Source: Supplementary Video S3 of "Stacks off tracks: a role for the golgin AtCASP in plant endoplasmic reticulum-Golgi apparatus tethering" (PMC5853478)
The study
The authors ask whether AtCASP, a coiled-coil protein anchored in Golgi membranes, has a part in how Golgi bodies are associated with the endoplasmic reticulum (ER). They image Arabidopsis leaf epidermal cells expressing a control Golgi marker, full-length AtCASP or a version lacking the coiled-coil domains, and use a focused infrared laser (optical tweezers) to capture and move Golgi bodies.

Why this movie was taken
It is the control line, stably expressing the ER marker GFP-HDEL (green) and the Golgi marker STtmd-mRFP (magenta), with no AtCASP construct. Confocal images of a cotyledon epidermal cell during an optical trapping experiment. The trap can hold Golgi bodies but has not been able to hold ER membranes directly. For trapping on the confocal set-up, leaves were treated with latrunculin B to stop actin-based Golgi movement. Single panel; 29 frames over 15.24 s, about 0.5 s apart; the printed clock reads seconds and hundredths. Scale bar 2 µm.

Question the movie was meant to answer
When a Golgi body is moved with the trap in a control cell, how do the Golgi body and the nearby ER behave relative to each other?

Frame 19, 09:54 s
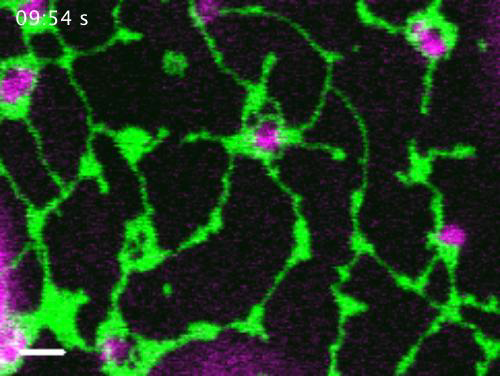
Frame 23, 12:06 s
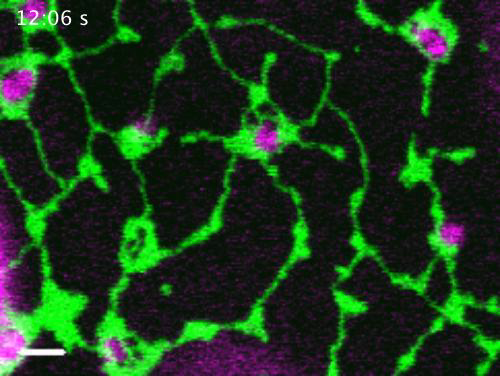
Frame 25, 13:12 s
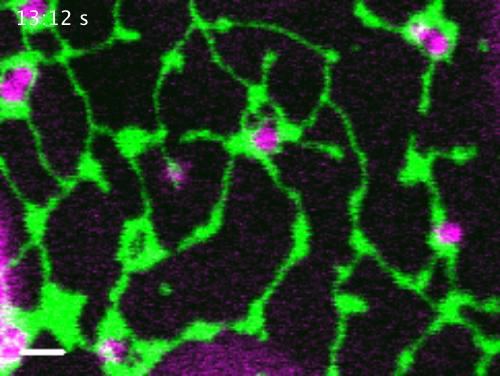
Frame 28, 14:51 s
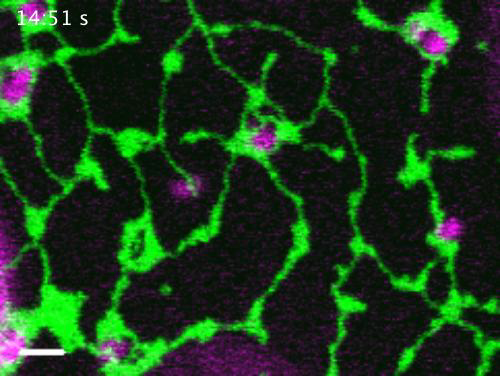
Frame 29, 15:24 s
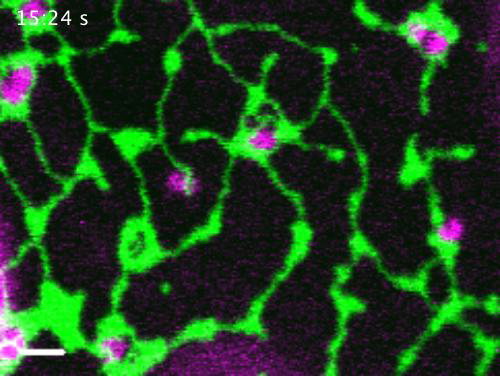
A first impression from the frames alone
An apparently isolated ER patch brightens after the towed tubule reaches it, as if filled through a new connection. Seen: the patch is stationary and dimmer than the network for about 19 frames. The stack overlaps it at frame 20, a tubule links to it by frames 21-22, it is brighter by frames 23-24, and then it remains a brighter, more compact node in the towed tubule. Inference: luminal GFP-HDEL may enter through a new fusion pore after a lag of roughly a second. If so, the cell held a disconnected ER fragment that re-joined the network when a Golgi body towed a tubule to it. The alternative is that the patch was lifted into focus, or already had a connection below the plane.

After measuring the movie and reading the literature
Dragged ER tubule catches a lone ER patch
In one plant cell, an ER patch with no visible link to the network was caught by a tubule that a laser-moved Golgi body dragged past it, and it then looked brighter largely because the tubule ran through it, with little sign that it was filled with fluorescent protein.

This rests on one contact in one cell. Two tests that would settle its meaning, a z-stack and bleaching before and after contact, cannot be made from the movie, so detachment and fusion remain untested.

A Golgi body held in the laser trap tows a thread of ER across a control cell. In its path lies an ER patch about one micrometre across. For nineteen frames it sits still with no link in the imaged plane: averaged green around it is at background, whereas the towed tubule stands more than forty grey levels above it. The stack reaches it at frame 20, the tubule touches at 21-22, and from frame 23 the patch is a bead in the tubule. The observation holds.

The brightening is local. Normalised to untouched ER, green in a fixed box rises 52% and the profile peak goes from 140 to 234, while two other isolated spots do not change. Large filling of the patch with luminal GFP is poorly supported, because the box now also contains a tubule. Subtracting it leaves about 12% more than before. In a simulation built from real pre-contact frames and clipped as displayed, 50-67% filling overshoots both total and saturation; the data fit roughly 0-20% extra. The delay is shared by the adjoining tubule, which also starts dim.

Some measurements go against the simplest no-fill reading. Neither no-fill simulation reaches the observed total, and the closest case has 15% extra. The narrower profile does not prove that the patch shrank, since adding a tubule narrows it equally; the area hardly changes. A small filling, a thicker tubule inside the patch or a slight return to focus could each supply the remainder.

Attachment is better supported than filling. In frames 26-29 light is lost at the patch's far edge, which overlap alone cannot cause, though the per-frame edge shift is small. In the other movies the event is seen in none of four. In Video S1, a trapped Golgi body without a tubule passes a similar spot, which neither brightens at the pass nor joins the network: one case, in a different line.

Fig. 5a of the source paper prints the sequence; its legend and the passages I read do not remark on it. A review already describes trap-towed ER wrapped around static islands, associating stably and forming three-way junctions, and another describes towed ER hooked at anchored places. What is left as new is small: the island here had no visible link beforehand, and its light was measured through the contact.

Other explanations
1. Large luminal filling through a new fusion pore (first reader's inference). For: profile peak up 67%; the patch was dimmer than network nodes. Against: net green only +12%; 50-67% filling overshoots mass and saturation; the tubule brightens over the same frames. About 0.07. A top-up of 10-20% is not excluded; 15% extra is the closest simulated case.
2. Lifted into focus by the tubule or trap. For: the trapped stack looks blurred, and the new tubule starts dim and brightens. Against: net green rises little and other isolated spots do not change, although those were not touched, so they only exclude a field-wide shift. About 0.15 as the main cause; could supply the residual.
3. Already connected in a deeper plane. Not testable here. About 0.4-0.5 as a fact about the patch, independent of the brightening.
4. Mere crossing in projection, no attachment. For: adding the tubule alone reproduces the width and most of the brightness. Against: light is lost at the far edge in frames 26-29, which addition cannot do, and the patch stops being distinct from the tubule. The edge shift is only 1-2 SD in the per-frame limit. About 0.13.
5. Global gain, bleaching or field-wide focus change. Rejected by unchanged spots and reference regions.

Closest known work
Nearest: PMC5216105 (opened at passages; review). It reports that pulling ER with a trapped Golgi body and wrapping it around static islands or nodes gave stable association and new three-way junctions, citing Sparkes et al. 2009b; it describes static nodes (printed as 0.1-03 µm2) and static cisternal regions above 0.3 µm2. Same: towed ER caught on a static ER element. Left as new: the element here had no visible in-plane link beforehand, and its green was measured through the contact (one event).
PMC4809892 (opened; review): trap-remodelled ER hooked or anchored at places indicative of plasma membrane anchoring. Same kind of catch, no isolated patch.
PMC5853868 (opened; commentary): dragged ER tubules can establish new contact sites at other ER locations.
PMC5853952 (opened): after deplasmolysis, GFP-HDEL boluses interpreted as isolated ER pulled from the network, with slow recovery and limited connectivity. Different cause; retrieved passages show no rejoining.
PMC3866526 (opened): review of plant ER homotypic fusion by RHD3.
PMC2668765, PMC6876568 (abstracts in search results only): reversible neuronal ER fission; reticulon-driven fragmentation balanced by atlastin.
Sparkes et al. 2009 (Traffic), the primary report, did not come up in the search and was not read; it may already show such an island.

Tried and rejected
Raw box intensity suggested a ~50% gain but includes the newly arrived tubule. First boxes for the isolated control spots missed them (sums near zero); corrected in checks. Per-frame tubule subtraction was noisy (normalised 57-75k in frames 24-29), so frames were pooled. The narrowing of the patch was first read as compaction and is withdrawn as evidence: the simulated tubule alone narrows the profile equally. A core region normalised for gain did rise from ~130 to ~200; it is not corrected for the tubule, so it does not separate filling from addition. The free ER tip passed at frames 15-17 was uninformative as a second contact: already connected, and its box takes in the passing tubule and stack. Automatic searches for isolated objects in other movies mostly found clock characters or dim out-of-focus ER; S1 gave one useful match.

